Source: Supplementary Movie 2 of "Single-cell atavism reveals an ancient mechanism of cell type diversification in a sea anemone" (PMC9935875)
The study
The authors use CRISPR/Cas9 to delete the transcription factor gene NvSox2 in the sea anemone Nematostella vectensis and compare the stinging cells of mutant and wild type polyps. A piercing stinging cell holds a capsule with a coiled tubule that can evert; the spiny basal part of the tubule is called the harpoon.

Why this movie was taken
It is the mutant half of a pair; a companion movie shows a wild type polyp. It films a tentacle tip of a living NvSox2 mutant juvenile polyp (6-tentacle stage), immobilised in magnesium chloride and slightly compressed under a coverslip. An infrared laser on a 20X objective (100% power, 500 µs pulse) is used to provoke the stinging cells. Single panel, light microscopy, no fluorescent marker; the red circle marks the laser target. Some dark specks are dust on the lens. The scale bar appears to read 10 µm. The frame interval is not stated and no clock is printed.

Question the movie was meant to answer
How do stinging cells at the tentacle tip of an NvSox2 mutant respond to the laser, and what do any structures they release look like?

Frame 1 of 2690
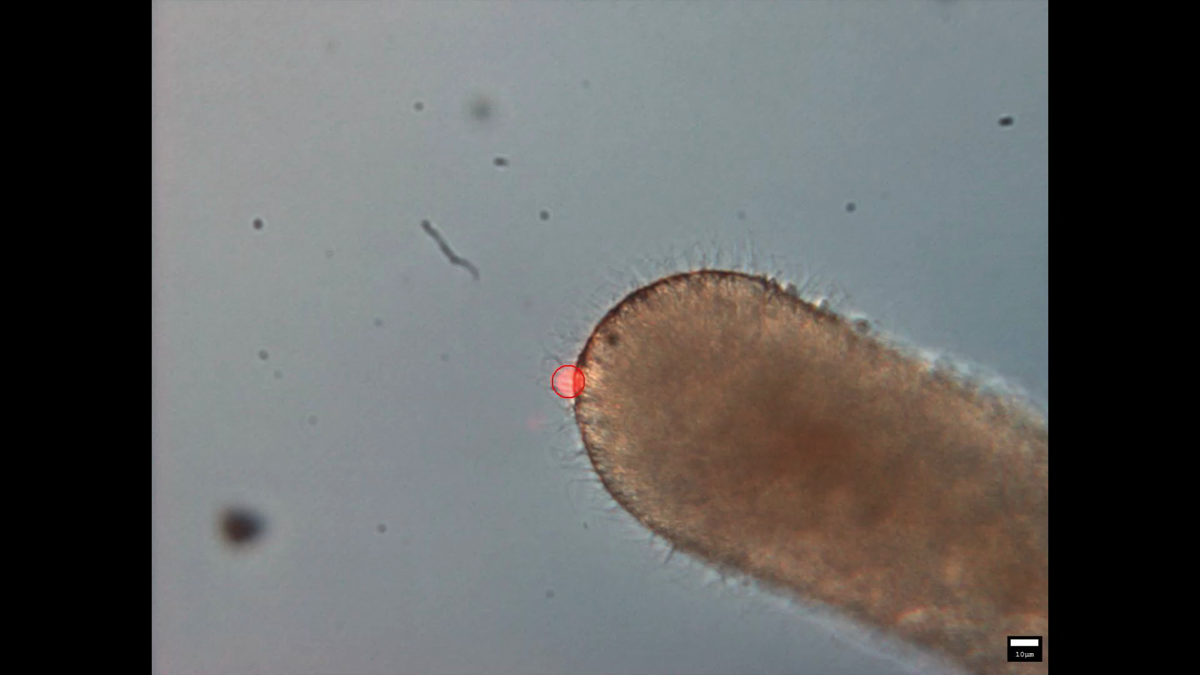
The tentacle tip of this NvSox2 mutant polyp is a stinging surface at rest. In *Nematostella*, the tentacle ectoderm is known to be packed with cnidocytes, both piercing nematocytes and ensnaring spirocytes, interspersed with sensory and supporting cells. Each cnidocyte holds a pressurised, secreted capsule with a tubule coiled inside. A trigger opens the capsule and the tubule turns inside out, in piercing types led by the spiny harpoon, faster than ordinary video can resolve.

The fine striations running perpendicular to the surface fit tall, closely packed ectodermal cells and elongated capsules, although capsule types cannot be told apart here without a label. The hair-like projections fringing the tip are probably cilia and sensory processes, some of them perhaps the cnidocytes' own mechanosensory apparatus. The darker core is probably gastrodermis seen through the thickness of the tentacle.

Magnesium chloride suppresses muscle contraction and neural signalling, so the laser should act as a local physical trigger, probably through heat or membrane disruption, rather than as a mimic of prey contact. Its target straddles the ectodermal edge, where apical ends of cnidocytes meet the water. The epithelium there is smooth and intact, with no clear everted tubule, so anything emerging later can be judged against this baseline. The test is whether cells lacking NvSox2 can fire, and what kind of tubule they release.

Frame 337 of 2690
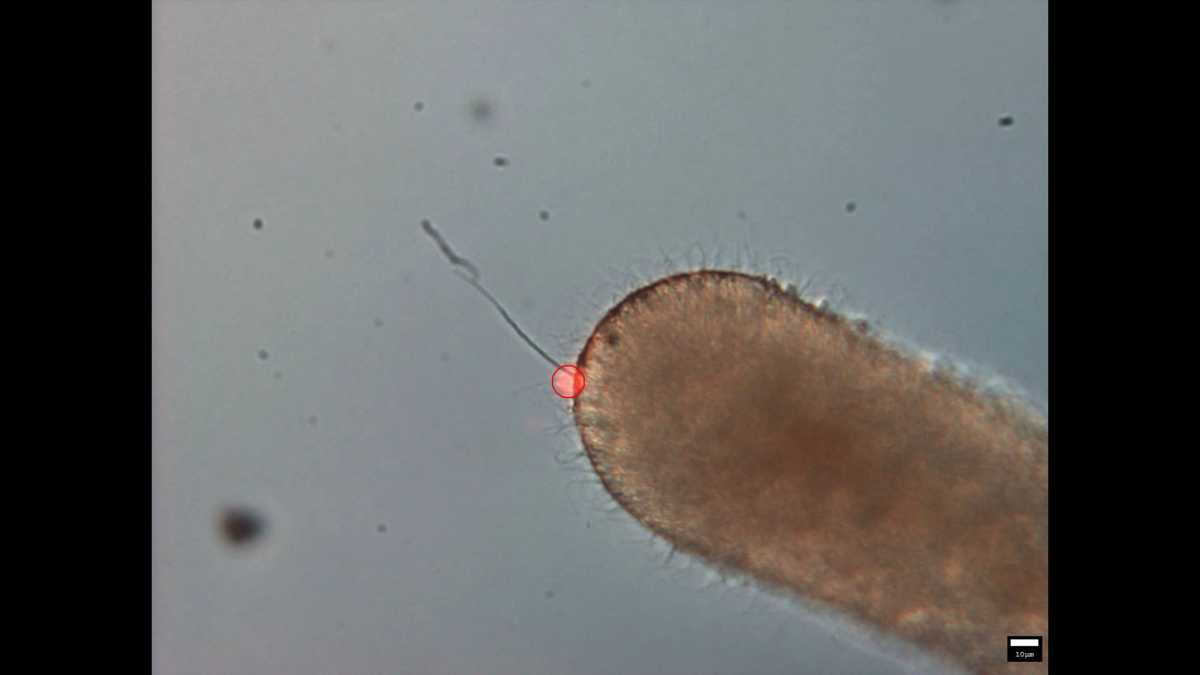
A cnidocyte at the laser target has fired, so at least one stinging cell in this mutant can open its capsule and release its tubule. The thread starts at the targeted ectodermal edge and reaches nearly 60 µm into the water. The short kinked line near its far end was there before the thread, has not moved, and is not part of it.

The tubule came out in steps. About 27 µm appeared within five frames (frames 51–56), it lengthened slowly to about 40 µm, stalled, then surged by almost 20 µm around frame 306. It advanced at its free end while its base kept nearly the same path, which fits eversion, with each new stretch passing through the part already out. The surges probably reflect capsule pressure overcoming friction or twisting in the tubule.

The first burst fits explosive discharge, but later emission spread over hundreds of frames is slower relative to it; the unknown frame interval prevents a real speed. The first 33 µm or so is dark and ends abruptly where the fainter outer stretch begins. That could be a spiny base followed by a thinner tubule, or an outer part lying out of focus. Spines are not resolved and the marker hides the attachment. Neighbouring cells show no discharge.

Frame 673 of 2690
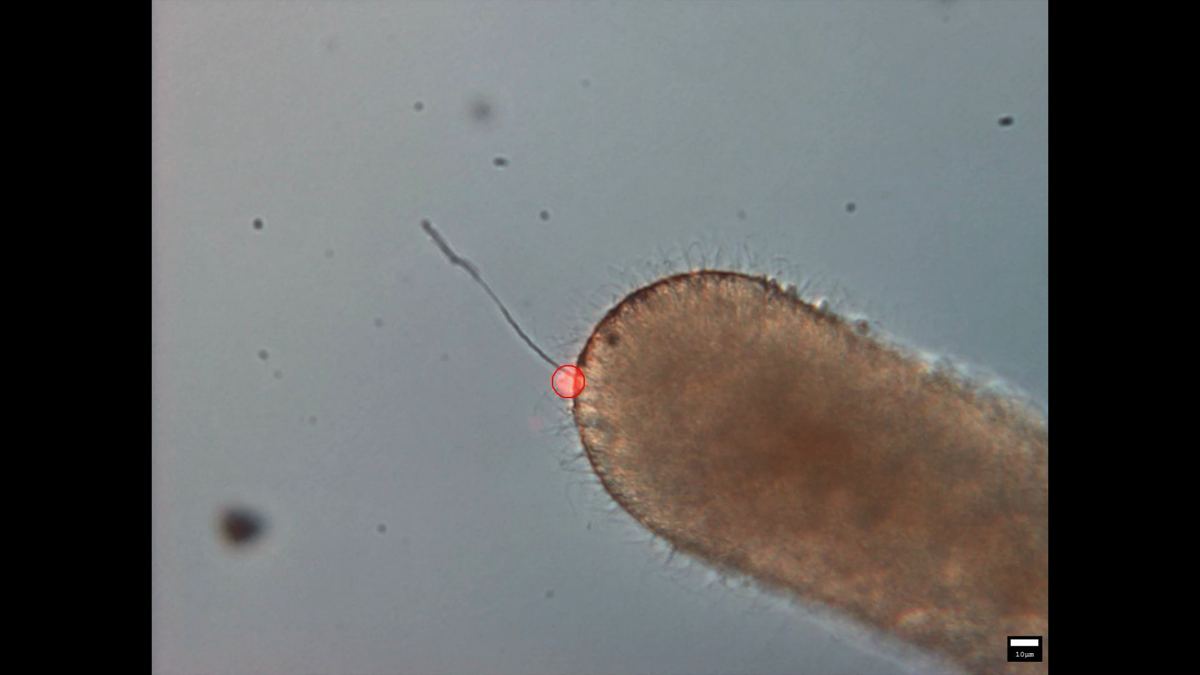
The cnidocyte has not finished firing: its tubule stalls, then everts again. The free end rests at about 57 µm for nearly 200 frames, with only a slight sideways swing. From about frame 515 the outer thread swings and lengthens by about 15 µm, reaching 72 µm by frame 590, and then stalls once more. The base stays at the laser target and the stretch nearest the ectoderm keeps its path, so the new length is again added at the far end, as eversion predicts. A partly everted tubule that stalls and restarts probably still has uneverted tubule inside it and some capsule pressure behind it.

The newly everted stretch passes over the kinked line, which does not move as the thread crosses it. The same kinked mark sits in the same place in the wild type movie, so it is dust in the optical path and not a filament that the tubule has stuck to.

The tentacle neither contracts nor visibly discharges more cnidocytes, so the response remains local. The dark stretch of about 33 µm nearest the ectoderm stays distinct from the paler outer thread, but spines cannot be resolved and the attachment is still hidden by the target marker.

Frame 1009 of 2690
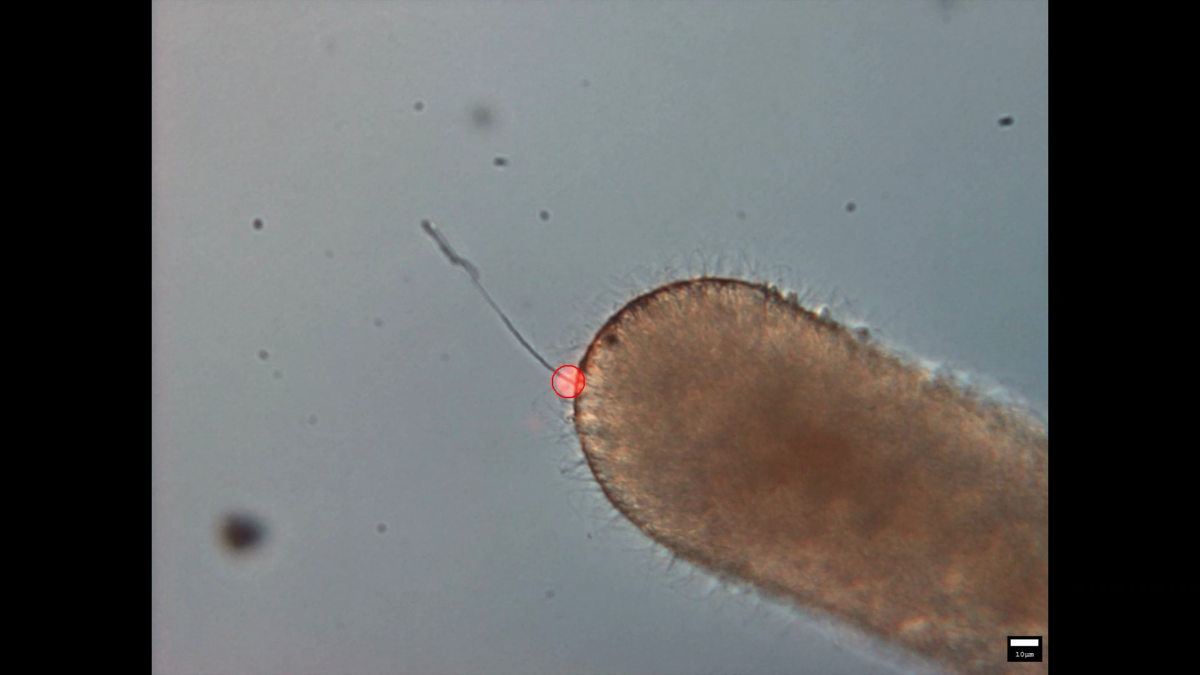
The discharged tubule makes one more small advance and then rests. Its free end is steady at about 72 µm at first, then moves outward by 4–5 µm between about frames 800 and 900, leaving a thread of roughly 77 µm. The outer part straightens as it does so, but the length measured along the thread also increases, so this is probably a last pulse of eversion and not straightening alone. The tubule does not retract, which fits a capsule that discharges irreversibly, and no neighbouring cell fires. The tentacle stays relaxed, as expected in magnesium chloride. Its small abrupt shift late in the interval, about 2–3 µm, is probably passive, since blurred particles in the preparation move equally.

The tubule is carried along with the tentacle, while the kinked line stays fixed along with the sharp dust specks. Much of the outer tubule overlaps this dust mark, which makes its tip hard to see.

The part nearest the ectoderm remains darker than the fainter outer part. Its attachment is still masked, so a harpoon cannot be ruled out there.

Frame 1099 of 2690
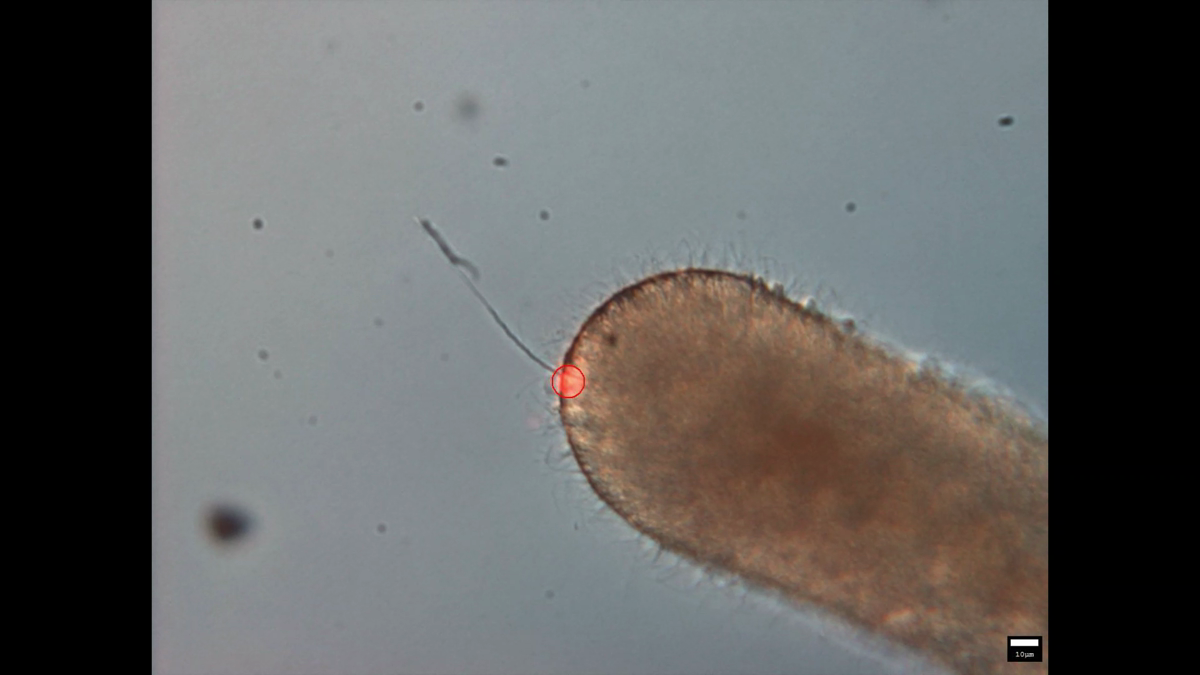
The fired cnidocyte shows no further eversion, and no neighbouring cell visibly discharges. The tentacle moves about 5 µm in small steps without contracting, and blurred particles in the preparation move with it, so this is passive displacement (probably repositioning) rather than muscle action. The tubule moves with the tentacle, so it is still anchored in the ectoderm.

This displacement reveals both ends of the tubule better. A fine thread now projects just beyond the stationary dust mark at the far end, which confirms that the tubule runs past it and spans about 75 µm. The projecting tip fits the tentacle's shift, so it need not mean renewed eversion.

Near the ectoderm, several micrometres previously hidden by the target marker are exposed. They belong to the darker stretch and are no broader than the rest of it, so nothing marks out a separate short harpoon at the very base. Whether the whole dark stretch is spiny cannot be seen at this resolution, and the last part at the cell surface is still masked.

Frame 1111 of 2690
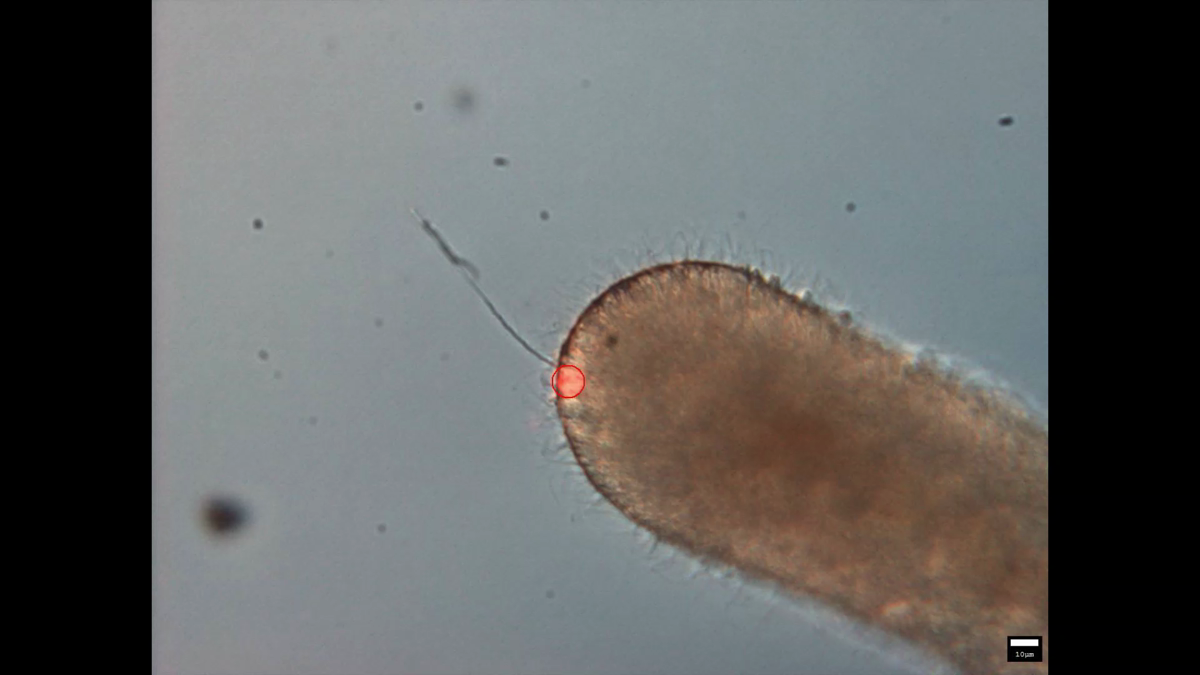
The fired cnidocyte and its neighbours show no new activity: nothing else discharges, and the tubule neither retracts nor visibly extends. The tentacle and the blurred particles again move together, by about 3–4 µm, so this is still passive displacement, probably repositioning that brings slightly different ectoderm under the laser.

The continued shift supports the last note's view of the tubule. Its fine tip now projects farther past the stationary dust mark, by about as much as the tentacle has moved, so a single thread of roughly 75 µm runs past the mark and moves as one with the tissue, still anchored in it.

The tubule's junction with the ectoderm has almost cleared the target marker, and the dark inner stretch continues nearly to the cell surface without a further thickening. This does not decide whether a harpoon is present: a spiny base could be the dark stretch itself, its spines are not resolved here, and any part still inside the tissue is hidden.

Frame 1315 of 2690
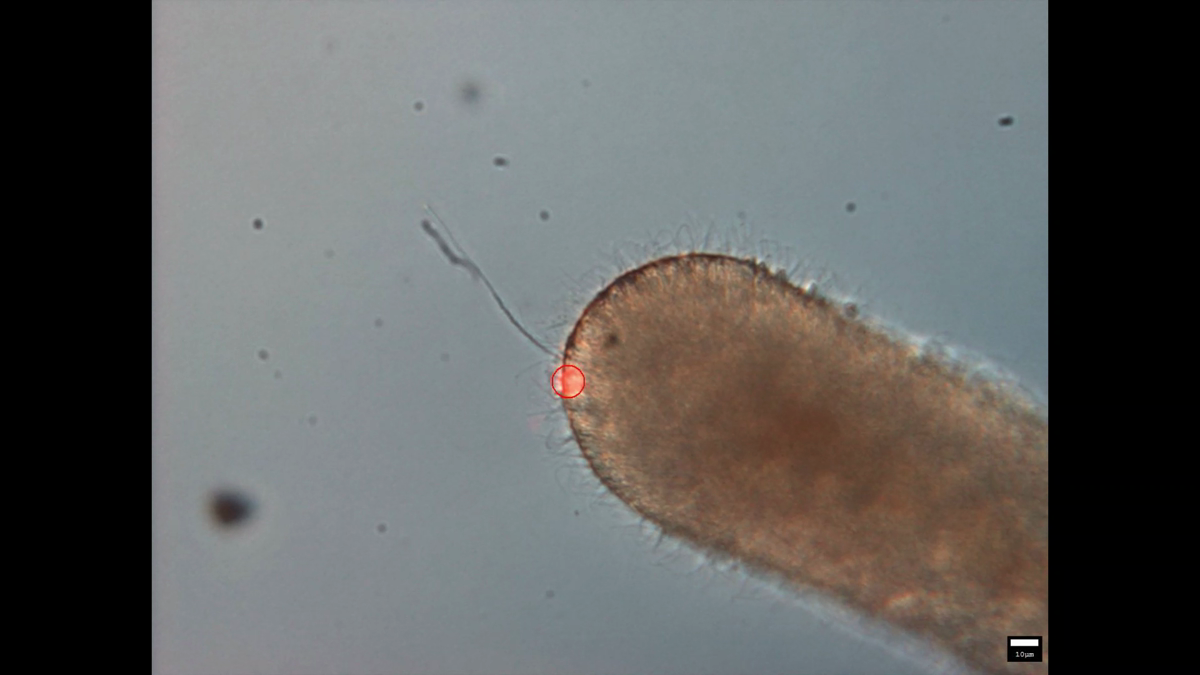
The targeted ectoderm stays quiet, while the spent cnidocyte's tubule remains anchored and everted. The tentacle moves back and forth by a few micrometres, ending about 3 µm away, and the blurred particles move with it. This is probably more repositioning to bring fresh ectoderm under the laser, and no second thread emerges there.

The shift shows the whole tubule for the first time. Its distal part now lies beside the stationary dust mark as a separate fine thread, so a single tubule about 75 µm long runs past it. Its free end swings slightly differently from the tissue, as a flexible thread held only at its base would.

The base has now cleared the target marker. The inner 33 µm or so is clearly darker than the fine outer part, right up to the cell surface. In *Nematostella* mastigophores, one of the piercing types, a spiny base of 30–40 µm leads into a narrower tubule (PMC3145756), so this thread could have such a base. An outer part tilted out of focus would look similar. Spines are not resolved, so the capsule type cannot be read from this thread alone.

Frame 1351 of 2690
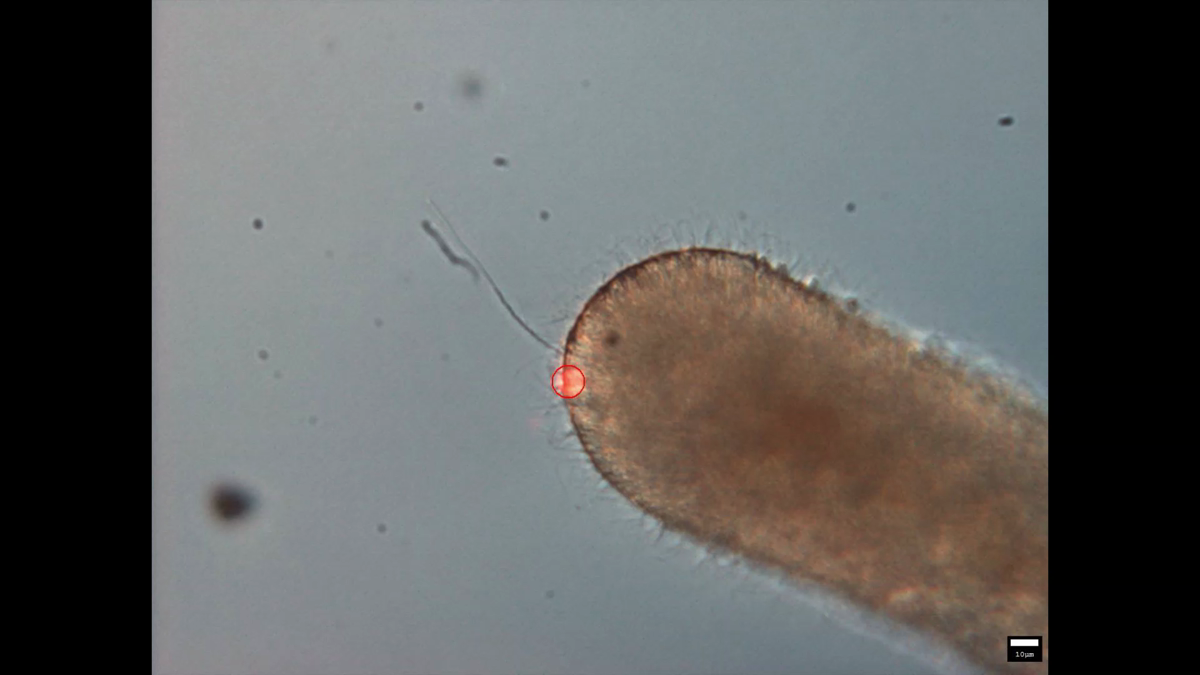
The targeted ectoderm remains unresponsive after its single discharge: no second tubule appears, and the fired cnidocyte's tubule neither lengthens nor retracts. The tentacle shifts by only about 2 µm, mostly late in the interval, and the blurred particles move with it. This again fits passive displacement, probably repositioning of ectoderm under the laser, rather than contraction.

The tubule travels with the tissue and separates further from the stationary dust mark. It can now be followed as one continuous, gently curved thread of 70–75 µm, which strengthens the last note's reading. Its outer part still looks fainter and finer than the part near the ectoderm; this could be a real step from a broader base to a thinner tubule, or a tilt out of focus. No short, stout swelling is seen at the exposed base, but spines cannot be resolved, so a harpoon is neither shown nor excluded. The quiet neighbours do not show that they are unable to fire, since no laser pulse can be timed here.

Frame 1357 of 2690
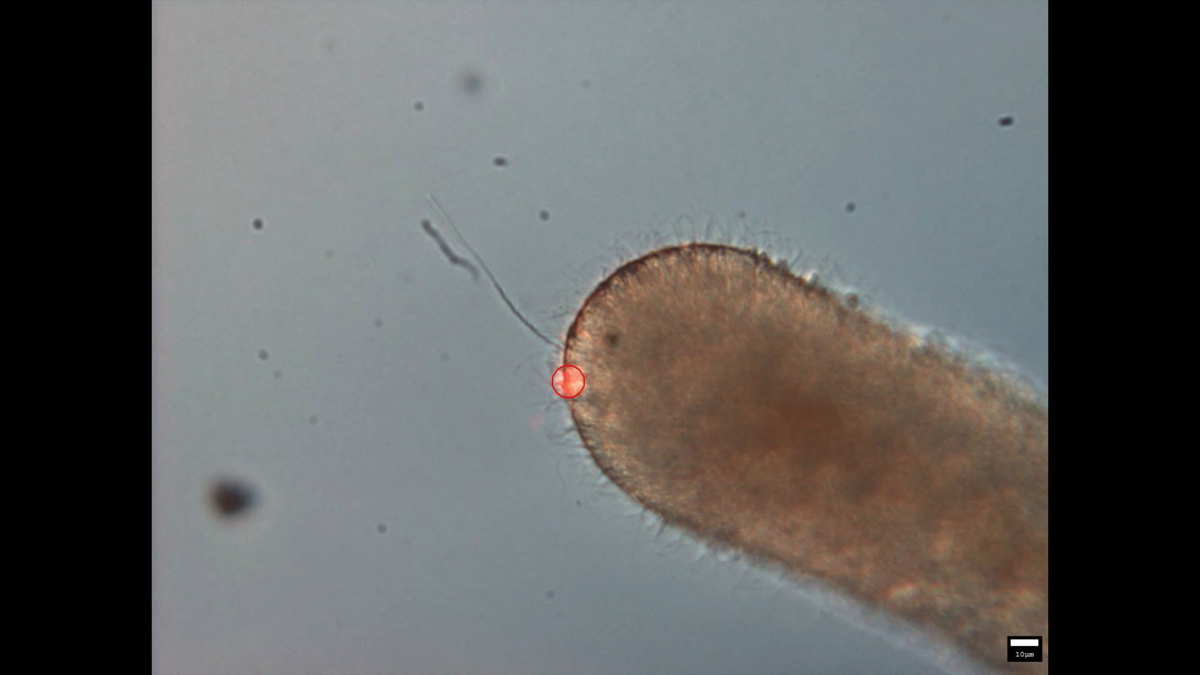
Nothing in the living tissue visibly changed over these few frames: the targeted ectoderm releases no second tubule, and the spent cnidocyte's thread neither lengthens nor retracts. The tentacle slides sideways by about 1.5 µm without changing shape. The blurred particles in the preparation move with it while the sharp dust specks stay put, so this is again passive displacement, probably small repositioning, and not contraction.

The tubule's base and free tip shift by about the same amount as the tissue, so the thread is still anchored where it left the ectoderm and has kept its length of 70–75 µm. Its darker inner stretch and fainter outer part look as before. The ectoderm now under the target still has an intact edge and upright surface projections, so it shows no visible damage. Whether it has received a pulse since the first discharge cannot be told from these frames.

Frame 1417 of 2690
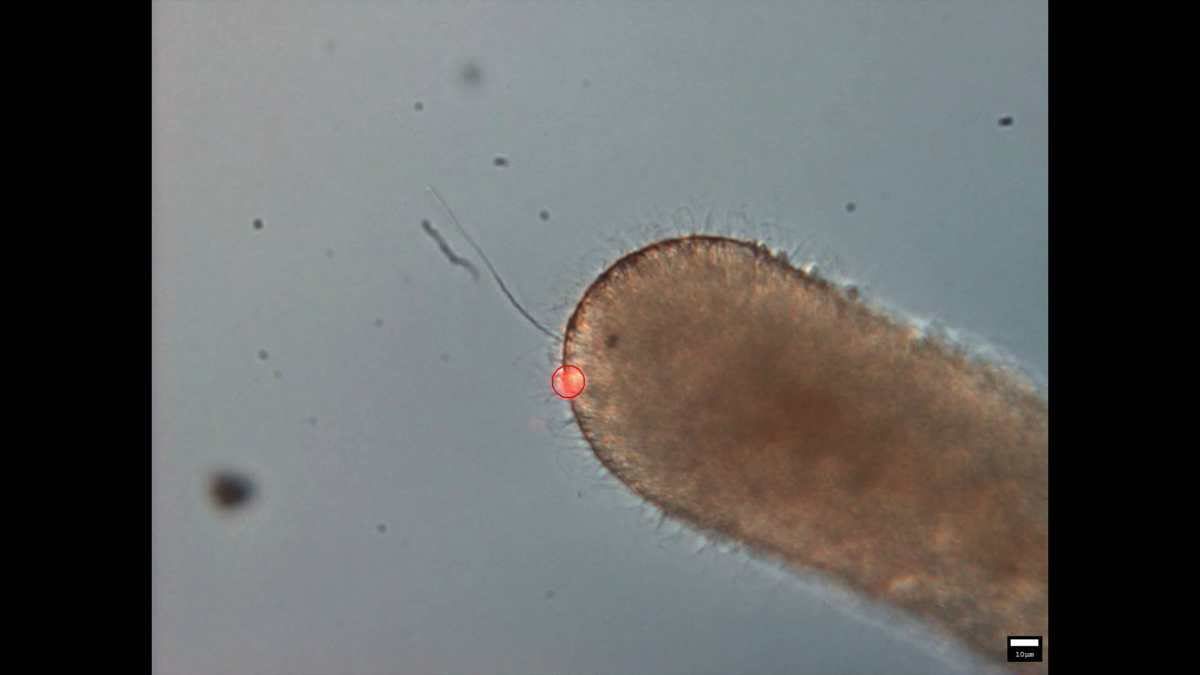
The targeted ectoderm remains quiet and no second tubule emerges, while the spent cnidocyte's thread neither extends nor retracts. The tentacle moves about 3 µm without changing shape, mostly within the first ten or so frames, then nearly holds still with a small further step at the end. The blurred particles move equally, so this is again passive displacement and not contraction.

The tubule's base and free tip travel with the tissue, so the thread is still anchored after repeated shifts. Its length of 70–75 µm is unchanged, and it still has a darker inner stretch whose spines, if any, are not resolved.

The successive moves have left the spent cell about 15 µm from the target, so the ectoderm now under the laser probably contains different cnidocytes that have not yet fired. Their silence cannot be read as failure, because no pulse can be identified here. The dark spot that appears to lie inside the tentacle tip stays fixed as the tissue slides past, so it is dust, not a capsule or cell.

